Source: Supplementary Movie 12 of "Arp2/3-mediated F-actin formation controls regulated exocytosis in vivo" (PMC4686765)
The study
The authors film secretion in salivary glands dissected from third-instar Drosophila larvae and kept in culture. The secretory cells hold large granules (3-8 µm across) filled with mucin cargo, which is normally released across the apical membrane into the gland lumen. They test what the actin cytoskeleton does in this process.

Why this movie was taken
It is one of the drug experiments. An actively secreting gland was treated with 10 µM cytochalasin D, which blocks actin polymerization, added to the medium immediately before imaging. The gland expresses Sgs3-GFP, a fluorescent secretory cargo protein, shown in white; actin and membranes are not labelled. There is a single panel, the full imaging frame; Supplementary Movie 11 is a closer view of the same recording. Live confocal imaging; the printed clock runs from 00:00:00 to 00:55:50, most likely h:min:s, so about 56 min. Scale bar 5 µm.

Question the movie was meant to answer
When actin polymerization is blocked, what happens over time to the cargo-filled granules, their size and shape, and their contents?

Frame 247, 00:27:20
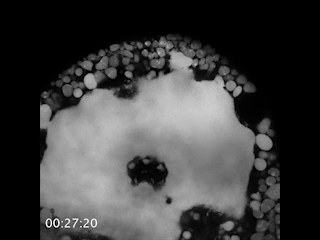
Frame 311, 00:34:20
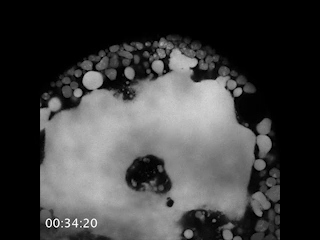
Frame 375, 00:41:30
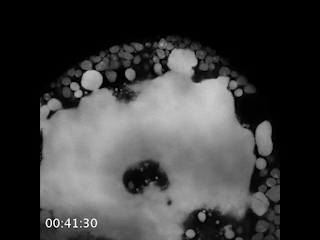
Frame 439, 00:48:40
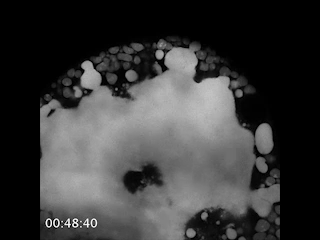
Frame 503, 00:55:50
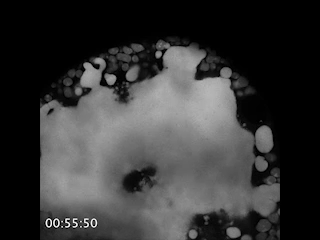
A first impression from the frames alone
The necked granule loses its neck, dims to an intermediate level, rounds, then elongates basally. Seen: it turns bright and smooth by 30:50 and forms a teardrop pointing to the lumen. It then shrinks and dims until it is greyer than the bright fused compartments on both sides, with no neck visible in the later sampled frames. Near 53:20-55:50 it lengthens away from the lumen and looks larger. Inference: it may have closed its pore after partial release and later fused with another granule or been deformed by its neighbours. It would be a rare case of one compartment going through opening, partial loss, possible closure and regrowth, a different fate from either full collapse or permanent inflation.

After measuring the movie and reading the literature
One granule's "life story" is really two
Followed frame by frame, the secretory granule said to grow a neck, dim, round up and then regrow is two separate granules: one tapers toward the lumen and slowly shrinks, while another about 25 µm away keeps its size, dims about as much as the lumen, and later enlarges when a neighbour fuses with it.

The claim fails its first test, identity. The first reader described one granule in a cytochalasin-treated gland that opens toward the lumen, dims, loses its neck, rounds up and lengthens basally, as if it released part of its cargo, resealed and was reused. No single granule does this (0 of 1). Two granules lie between the large sphere and the compound compartment, both visible for most of the period, and sparse frames let them be joined into one story.

Granule B, on the right, flashes in one frame at 30:42 (97 to 167), the sign the authors use for fusion, and tapers toward the lumen. It shrinks from about 150 to 73 px over frames 279-389 and fades to a blurred remnant. It regains a little area near frame 400, and a small granule joins it near 420, but it does not lengthen basally. Its edge softens, so part of the loss may be movement out of the plane. As a test, I followed 26 unfused granules for the same time: none fell below 0.70 of its area, against 0.50 for B.

Granule A, on the left, flashes earlier, at 28:02, when an upper granule lights up and merges with one beneath it. Its area then holds near 100 px for some 20 minutes. It dims 19%, close to the lumen, so its grey look needs no cargo loss. It enlarges in two steps; at frame 481 a bright lobe appears at its upper right and is absorbed within about five frames. That is compound fusion, which the paper reports for these drugs. Whether A has a pore out of plane cannot be told.

What survives is modest. Three fused granules of 27 brightening events shrank clearly over about 10 minutes: B, C (0.46) and E (0.64), the last two with unchanged edges. Against a general rule, A and another kept their size, two shrank mildly, others grew by fusion, and many could not be followed. The shrinkage is seen; outflow through a narrow pore is inferred and untested, and my attempts to count it in the latrunculin and control movies failed. The paper plots no drug size curve. Work in the same gland already shows full collapse, kiss-and-run, stalling and compound exocytosis, and release without actomyosin. A z-stack with luminal dextran would show whether B drains or drifts. The single-granule story should be dropped.

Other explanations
1) The reader's version, one granule that opens, partly releases, reseals and regrows (under 3%). Against: two objects are visible at once, and the one that elongates never had an in-plane neck and kept its area.
2) B's shrinkage is mainly movement out of focus (about 25-30%). For: edge 0.36 to 0.28 and a blurred remnant. Against: no lateral drift, 0 of 26 unfused granules shrank that far, and C shrinks with an unchanged edge. No z-stack, so not excluded.
3) A resealed or re-acidified (about 10%). For: no in-plane neck. Against: its dimming is close to the lumen's. An out-of-plane pore cannot be told from a closed compartment.
4) Bleaching or a global focus change: explains much of A's dimming, not B's area loss or A's steps.
5) A's late lengthening is squeezing by neighbours (under 5%). Against: a new bright lobe appears in one frame (481) and merges within about 5 frames, with area rising.

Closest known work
Nearest: PMC10501449 (opened by passage), same gland and glue cargo. Wild type 67% membrane crumpling, 23% kiss-and-run, 6% full collapse, 4% stalling; Arp2/3 loss raises full collapse; content can be released without actomyosin; narrow stalled pores and compound exocytosis. Same: several fates side by side and release without actomyosin. Differs: genetic or CK666 perturbation. Left as new: only the ~10-min slow shrinkage under cytochalasin, not found in the passages read.
PMC10038153 (opened by passage): size reduction prolonged from 170 s to 361 s in swip-1 mutants; a different perturbation and shorter.
PMC7348895 (review, by passage): fused granules can shrink while keeping an omega shape, and can persist as ghosts that later granules fuse with.
PMC4686765 (source, by passage): drug-induced expansion and compound fusion.
PMC9813115 (abstract only): granule acidification, a lead for reading the flash as a pH rise.

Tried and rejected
First automatic track of B jumped to the lumen after frame 378; replaced by local segmentation and fixed thresholds. The survey of 27 events in this movie had many merged tracks, so no fraction of shrinking granules is claimed. Two further apparent shrinkers, (218,85) 0.60 and (185,61) 0.54 at 60 frames, are crowded, with softer edges or unreliable outlines, and (185,61) then merges; (184,65) was lost. None are counted. One track of E failed when started during its merger (frame 86); the count uses the start at frame 90. The same survey on Movie 10 (latrunculin) and Movie 2 (control) failed by merging and mis-segmentation, so the slow shrinkage has no same-method comparison with untreated glands; the control timing used is the paper's own curve. The Movie 9 sphere fell from about 4000 to 3600 px between frames 17 and 137 but the outline jumped in between. Title searches for older actomyosin papers did not return them.

